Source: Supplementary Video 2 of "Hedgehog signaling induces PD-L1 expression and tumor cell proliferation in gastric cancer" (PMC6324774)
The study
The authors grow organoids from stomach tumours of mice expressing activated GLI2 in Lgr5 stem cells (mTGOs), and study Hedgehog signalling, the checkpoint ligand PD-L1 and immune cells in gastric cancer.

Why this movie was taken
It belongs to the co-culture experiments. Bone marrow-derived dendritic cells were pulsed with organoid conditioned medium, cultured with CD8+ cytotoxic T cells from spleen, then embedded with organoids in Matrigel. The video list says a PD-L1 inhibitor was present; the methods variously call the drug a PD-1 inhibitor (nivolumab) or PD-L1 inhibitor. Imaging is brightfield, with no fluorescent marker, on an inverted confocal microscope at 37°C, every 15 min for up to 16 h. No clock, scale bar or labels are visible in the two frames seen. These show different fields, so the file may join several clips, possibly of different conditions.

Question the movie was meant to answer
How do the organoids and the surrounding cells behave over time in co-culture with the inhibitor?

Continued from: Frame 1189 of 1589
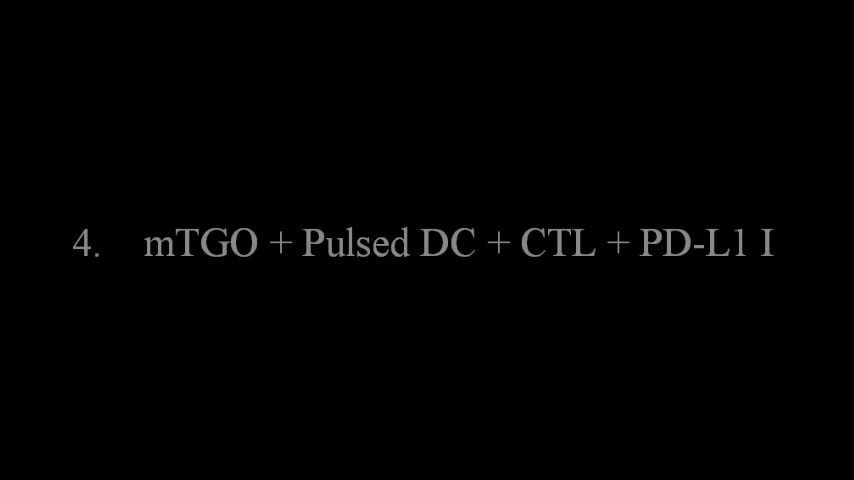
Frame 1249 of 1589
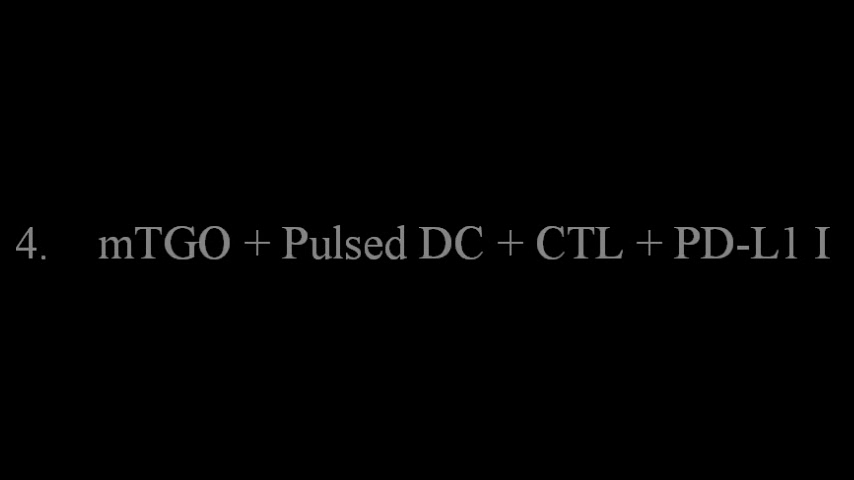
The tumour organoids and immune cells remain out of view through this whole interval, so the system shows no change and the effect of PD-L1 blockade on T cell attack is still untested. The title keeps the same wording as it peaks and fades: tumour organoids, pulsed dendritic cells, cytotoxic T cells and PD-L1 inhibitor.

One limit on the coming comparison is worth setting out. Blocking PD-L1 can only release T cells that already recognise the epithelium: it should restore signalling through an engaged T cell receptor, not create recognition or bring T cells to the organoid. If the next organoids survive, the drug need not have failed, because poor priming, low MHC class I or too few contacts in the gel would also protect them. If they break down, three baselines must be exceeded: the rounding of the drug-only organoid, the darkening and lumen loss seen with unpulsed cells, and the folding and luminal filling of the undrugged mixture.

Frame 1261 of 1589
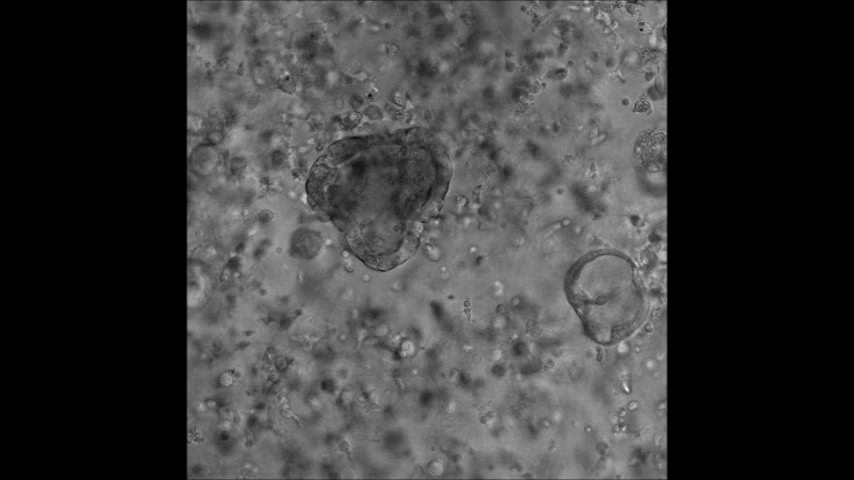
With PD-L1 inhibitor present, the tumour organoids enter this clip with their epithelia still closed, so any killing before imaging has not destroyed them. The large, three-lobed organoid keeps a thick, sharply bordered wall around a dark interior, probably shed cells and debris, or overlying epithelium seen through its depth. The smaller one is a thin-walled cyst with a clear lumen, which implies sealed junctions and retained fluid; an infolding crosses part of it, so buckling is not unique to the undrugged clip and may precede any attack.

Small cells, probably mostly T cells with some dendritic cells, fill the gel. Some crowd one broad flank of the large organoid and its narrow lobe, and others line one side of the cyst. These are the likeliest sites for released T cells to act, but a single view cannot separate engagement from overlap. A granular, vesicle-filled sphere at the field's edge could be a dying organoid, already degraded at the start.

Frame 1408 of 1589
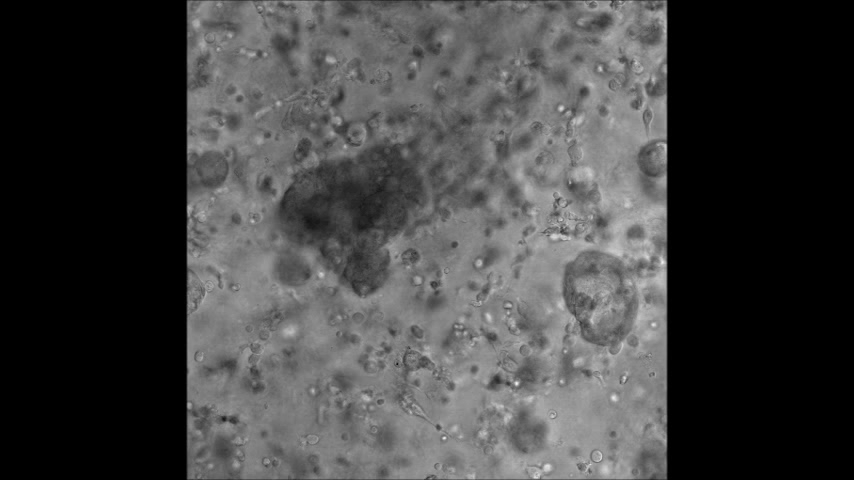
The large tumour organoid appears to lose its epithelial architecture, as its sharp, thick wall gives way within two or three images to a dark, granular mass and the narrow lobe pinches into a knobbly knot. Cells losing polarity and packing into a collapsing lumen could do this, but a shift in focal plane is the likelier cause of that first step: the blurred pattern of small cells changes at once, and a large folded organoid lost its visible wall as abruptly with unpulsed dendritic cells. A vesicle-like body swells at the lobe's neck midway, then fades, perhaps trapped lumen fluid or a dying cell.

The cyst first rounds and stays clear. Its wall then thickens and its infold deepens, so a notch pinches it into two linked chambers with a dark rounded body between them, probably the fold's tip or a cell clump; granular material follows while the outer border stays closed.

Small cells turn over nearby and spindle-shaped cells appear. From late in the interval, rounded small cells sit against the cyst's pole in successive images, a plausible immune contact, yet the wall beneath them stays unbroken. PD-L1 release remains plausible rather than shown. The edge sphere I called possibly dying now looks smooth and closed, so that reading was probably wrong.

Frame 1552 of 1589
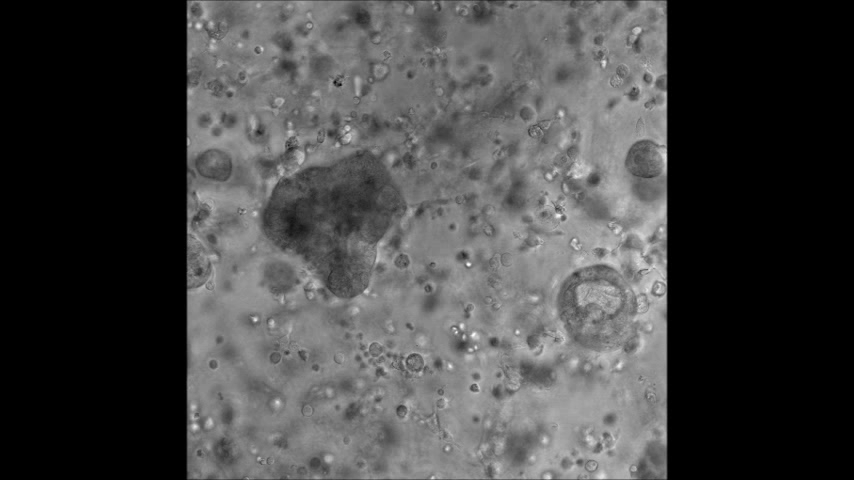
Both tumour organoids remain closed epithelial bodies despite PD-L1 inhibitor and surrounding immune cells, and they look more orderly than before. The large one regains a smooth, continuous border as its knobbly knot gradually becomes a rounded lobe with a broad neck. A neighbouring sphere also sharpens, so focus drift probably hid much of the wall earlier, although cells rejoining and tightening their surface could contribute. Its interior stays dark, so packed or dying cells inside are not excluded.

The cyst slowly changes from a notched, two-chambered oval into a nearly round body. One half keeps a thick wall around a small lumen, into which a rounded knob projects by the end; the other half fills with pale granular tissue or debris. Its cells may be growing taller as fluid leaves, or the fold may have closed off one chamber, though a different section could do the same.

A rounded small cell stays pressed to the cyst's pole through most of the interval, with a second beside it, then loosens and blurs. Contact this long is what killing would need, yet no breach forms beneath it. A thin strand also reaches the large organoid's flank midway and persists, perhaps a spindle cell's process or a stretched matrix fibre. Checkpoint release has produced no clear epithelial destruction in this field.

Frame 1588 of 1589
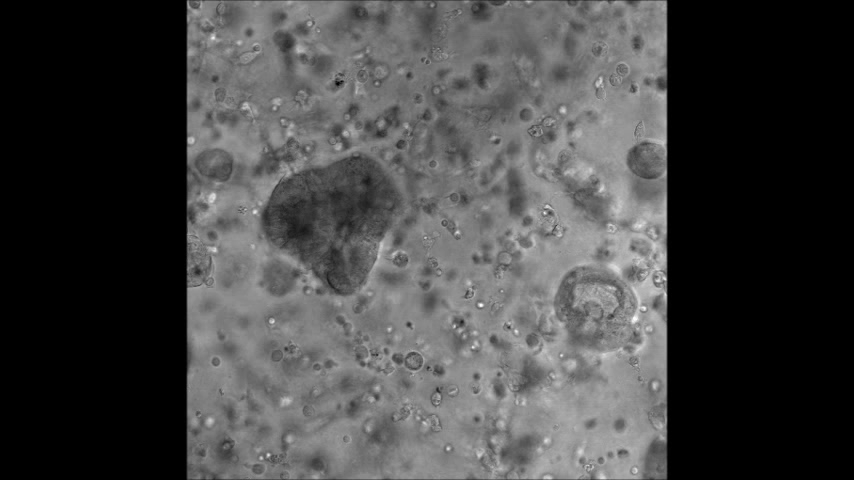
The cyst's folded epithelium becomes more clearly outlined as this last clip ends, while the large tumour organoid becomes more compact and both remain standing. The rounded knob of wall or clumped cells that already projected into the cyst's lumen stands out further, leaving the lumen crescent-shaped. The opposite wall stays thick, but the half behind the knob remains pale and granular with a faint outer border. Local buckling, shedding or early T cell damage could all do this, as could a slanted section.

The large organoid's lobe merges further into the body as the notch beside it straightens, consistent with surface tension across joined epithelium, though slight rotation could contribute. The strand at its flank breaks into beads and fades, so it was not lasting contact.

Small cells stay along the cyst's far flank; one broad, ruffled cell against the wall compacts into a small bright body, perhaps an immune cell rounding up or letting go. With PD-L1 blocked, these T cells show no clear destruction beyond the undrugged clip, though unmarked death inside either organoid would be missed.

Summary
Dendritic cells pulsed with organoid-conditioned medium should prime CD8+ T cells against tumour epithelium. PD-L1 binding PD-1 can restrain them, and an inhibitor should release them. The file joins four titled clips of 33 images each, about 8 hours if every 15-minute image was kept.

Condition 1 (61–388), unpulsed dendritic cells plus T cells: organoids kept closed borders, but a small cyst lost its visible lumen within five images and a folded organoid darkened. Condition 2 (451–778), PD-L1 inhibitor without immune cells: one organoid narrowed by about a seventh, then rolled or settled and blurred, staying closed.

In condition 3, primed cells without inhibitor (841–1168), a large hollow organoid widened, folded, shrank in section and filled with granular material. An oval neighbour became a dark mass by about 922, while a round one stayed closed but dented late.

In condition 4, primed cells with inhibitor (1261–1588), the large organoid lost its clear wall in two or three images, then regained a smooth border but stayed dark. The cyst folded into two chambers, then became round with a small lumen and a knob inside it. Focus drift complicates every clip.

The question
The movie answers this partly. It shows how organoids and cells behave, but not a clear effect of the inhibitor. With the drug, small cells kept changing places around two organoids that kept closed borders. Without it, folding and luminal filling were at least as marked. Lumen loss and darkening also occurred with unpulsed cells, and rounding with drug alone, so none of these by itself shows killing by primed T cells. In the companion movie, normal organoids with unpulsed cells also rounded and darkened. The drug-only organoid's survival cannot test checkpoint release, because no T cells were listed. No T cell was seen breaching epithelium. One field per condition, drifting focus and no death or T cell marker leave the drug's effect on killing unresolved.

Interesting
1. Organoids changed fastest in the opening images, even without immune cells (451–472) or with unpulsed ones (61–103). Handling, settling gel or released tension might make epithelium contract before any killing. I am fairly sure of the timing, not the cause, because focus shifts then too. Test with z-stacks of organoids alone after a longer settling period.

2. Rounded small cells sat against one pole of the drug-treated cyst for many images (about 1351–1501) without visible breach. If T cells, they may have lacked recognition or enough killing hits. The contact is fairly secure; cell identity, and whether it was one cell throughout, are not. Test with labelled T cells, calcium imaging and a live caspase-3/7 dye.

3. Neighbours fared differently without inhibitor: the oval organoid became a dark mass while the round one stayed closed (841–1168). They may differ in antigen display, PD-L1, starting health or only depth. I am moderately sure of the difference, not its cause. Test with z-stacks, a death dye, then staining the same organoids for MHC class I and PD-L1.

